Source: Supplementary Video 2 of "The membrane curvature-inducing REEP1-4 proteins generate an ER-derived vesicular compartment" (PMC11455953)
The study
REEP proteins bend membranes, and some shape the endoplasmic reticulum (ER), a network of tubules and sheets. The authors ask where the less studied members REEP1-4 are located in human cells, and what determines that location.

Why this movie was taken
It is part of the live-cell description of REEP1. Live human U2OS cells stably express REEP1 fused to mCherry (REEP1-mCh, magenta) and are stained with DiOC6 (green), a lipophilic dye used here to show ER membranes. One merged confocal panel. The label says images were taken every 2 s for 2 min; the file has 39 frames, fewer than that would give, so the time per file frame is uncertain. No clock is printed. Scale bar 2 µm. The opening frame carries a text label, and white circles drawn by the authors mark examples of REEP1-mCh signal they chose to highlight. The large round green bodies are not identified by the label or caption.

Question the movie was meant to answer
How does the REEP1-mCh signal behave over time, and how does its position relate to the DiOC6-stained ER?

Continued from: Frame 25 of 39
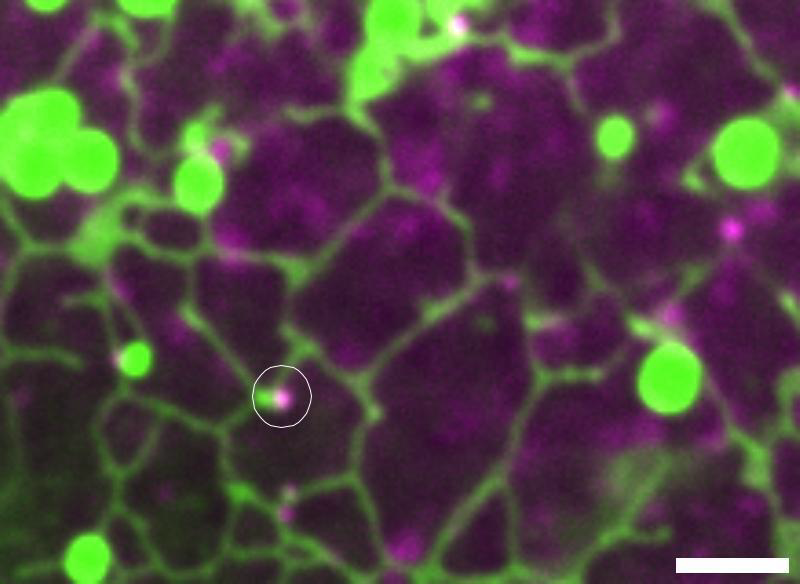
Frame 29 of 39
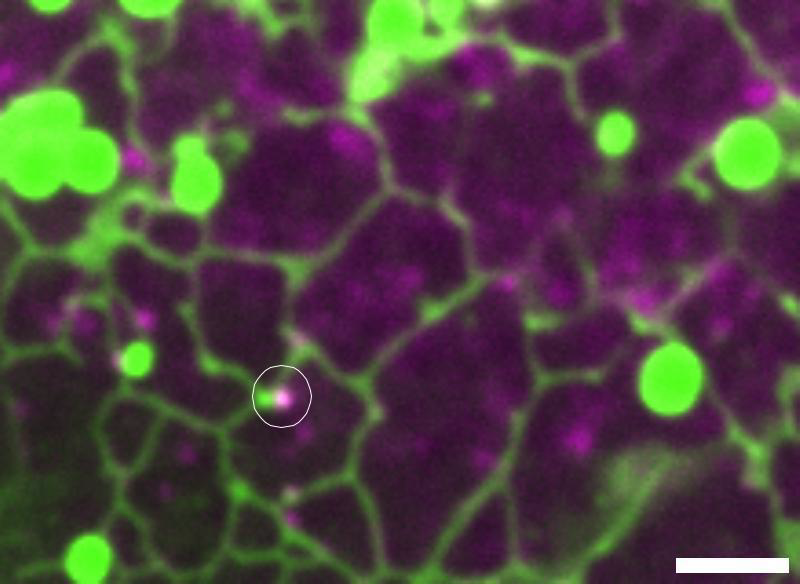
The circled REEP1 punctum stays beside its DiOC6-bright ER junction throughout, while a tubule entering that junction bends sharply in the last frame, replacing a straight strand with a kink. The thin strand from the junction to the tubule on the other side persists. The membrane can therefore remodel next to this site without displacing REEP1, which fits tethering at the junction, though REEP1 in the ER membrane and a docked vesicle still look alike. REEP1 also holds at the lower site and at the small round body's edge.

Elsewhere contacts turn over. A bright punctum moved about 0.45 µm to the end of a faint tubule, then disappeared within one frame, by release or loss of focus. REEP1 reappeared at the large round body's rim and was gone one frame later, so repeated visits describe that site better than an arrest. The REEP1 signal at the sheet edge has also left. By the end, diffuse REEP1 overlaps the tubules above that body. A side branch near the hazy ER patch withdrew without a REEP1 cap.

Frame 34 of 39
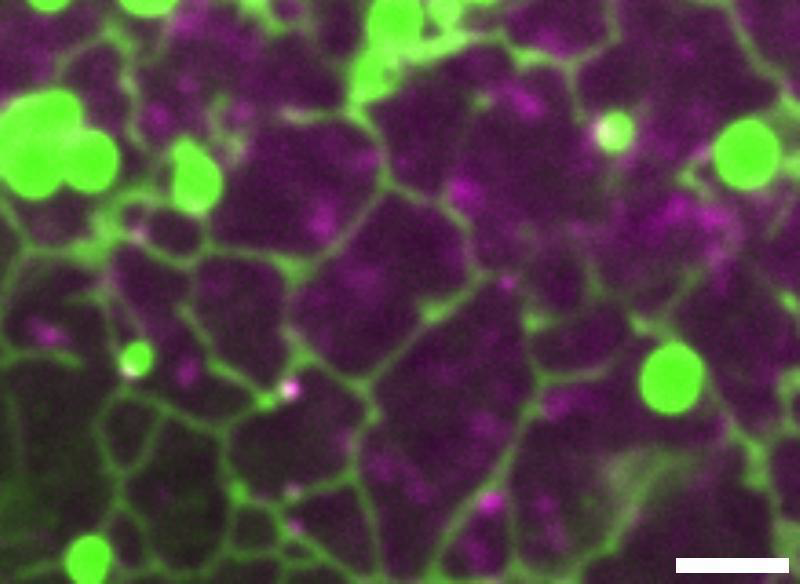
The long-followed REEP1 punctum slides a short way along the link between its DiOC6-bright ER junction and the neighbouring tubule. It held its place for about two frames, then shifted roughly 0.25 µm away from the junction, toward that tubule. The link, already present as a thin strand, became more DiOC6-bright at the same time, so the junction now forms a clear corner between two sides of the polygon above; whether membrane was added or the strand came into better focus is not resolved. REEP1 thus stays near the ER here but is not locked to one point.

Other ER-associated sites last: a small punctum persists beside the central ER junction in every frame, and the lower pair also holds. At the round body in the upper right, REEP1 appears on one side, then below, disappears, and returns on the opposite side. Such visits fit separate carriers passing or briefly docking better than a resident coat. REEP1 clusters inside polygons reshuffle from frame to frame, while most ER tubules barely move.

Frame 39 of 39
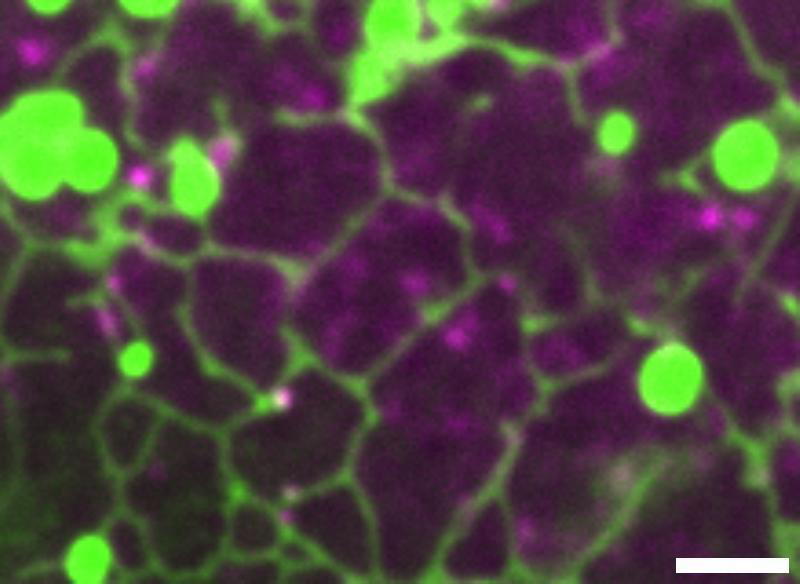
The system ends as it began: a slowly remodelling ER network and a mostly separate, fast-moving REEP1 population. The long-followed punctum slid about 0.2 µm back beside the DiOC6-bright junction over two to three frames, then stayed there, so it remains tethered to, or trapped near, the same patch of ER. REEP1 also persists at the central junction and at the lower pair of sites. The lasting signal at the small left-hand round body, however, fades within two frames and does not return, so that contact too was temporary.

Around the upper-right round body, REEP1 changes sides again. In one frame REEP1 briefly tinges nearby faint tubules, and this overlap is gone in the next. On the left, REEP1 meets the tip of a short ER strand for two frames, then lies nearer the neighbouring tubule.

Taken together, the movie favours small REEP1-bearing vesicles that dock on ER for varying times, slide along thin ER links and sometimes accompany growing tips. REEP1 within ER membrane at some sites remains possible.

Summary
The U2OS ER is a network of tubules that slowly rearranges. Tubules extended, bent, came together and withdrew, while most polygons kept their shape from frame 1 to 39. REEP1 did not coat this network. It formed small puncta and shifting clusters over a haze, and these moved or were replaced much faster than the nearby membrane: the ER pattern was largely preserved from one frame to the next (correlation 0.92), the REEP1 pattern mostly was not (0.23, partly because its signal is noisier).

Some puncta associated with the ER. One led a single, nearly straight ER tubule that crossed a neighbouring tubule and reached a membrane node at frame 7, about 0.6 µm per frame. The strand behind broke by frame 8, leaving a stub, but REEP1 and a small DiOC6-positive tip went on, at about 0.3 µm per frame, to a round DiOC6-bright body by frame 14 (about 5.5 µm in all). The second strand faded too, so no lasting tubule was left. A second punctum shifted between ER contacts until about frame 14, then moved back and forth by up to about 0.6 µm around one ER junction and the thin link leaving it, settling there from frame 22. A third barely moved throughout.

At the stated 2 s interval the file spans 76 s. Supplementary Video 1 of the same study has the 61 frames that 2 min would give, so this file is probably a shortened excerpt, and the tip grew at roughly 0.3 µm/s at first.

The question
The movie answers much of it. REEP1-mCh is dynamic and does not outline DiOC6-stained tubules; inside polygons it reshuffles between almost every pair of frames while the ER barely moves. Taken together, moderate and bright spots lie near ER little more often than chance (about 33% against 30%), but the brightest few per frame do so more often (about 64% against 35%). Some contacts are brief, and some last most of the movie (lower circled site, frames 1–39; upper punctum, roughly frames 14–39). One punctum advances with an ER tip (frames 1–14). REEP1 is therefore not a uniform ER-tubule coat here. What the puncta are is not settled: separate vesicles fit best, but REEP1 within ER membrane at some sites, loss of focus and mistaken identity between frames remain possible.

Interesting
1. A REEP1 punctum led an ER tip (frames 1–14), and stayed with the tip when the strand behind it broke. A carrier tethered to the ER might be pulled with it, or help pull it, along a microtubule. Another cell in this study also shows REEP1 at a growing tip (Supplementary Video 3). Coupling is fairly certain, a causal role is not: another tubule extended without a bright cap (frame 12). Label microtubules, image faster, and compare tip extension after REEP1 depletion or nocodazole.

2. REEP1 repeatedly visited the round DiOC6-bright bodies (frames 1, 14–23, 28–39), and stayed about 17 frames at one (19–35). These could be docking sites or chance passages beside large objects. Confidence is low, since the bodies, probably mitochondria, are unidentified and their glare hides neighbours. Add mitochondrial and lipid-droplet markers, and compare dwell times with randomised puncta paths.

3. ER-associated puncta differed in mobility: the lower site stayed fixed, joined by a second lasting punctum nearby (visible from frame 17), while the upper one moved, then settled at a junction. This could reflect tethers of different strength, or trapping at junctions. Persistence is fairly certain, its cause unknown. Bleach single puncta to test exchange with the ER, and use three-dimensional imaging or correlative electron microscopy to look for vesicles and tethers.

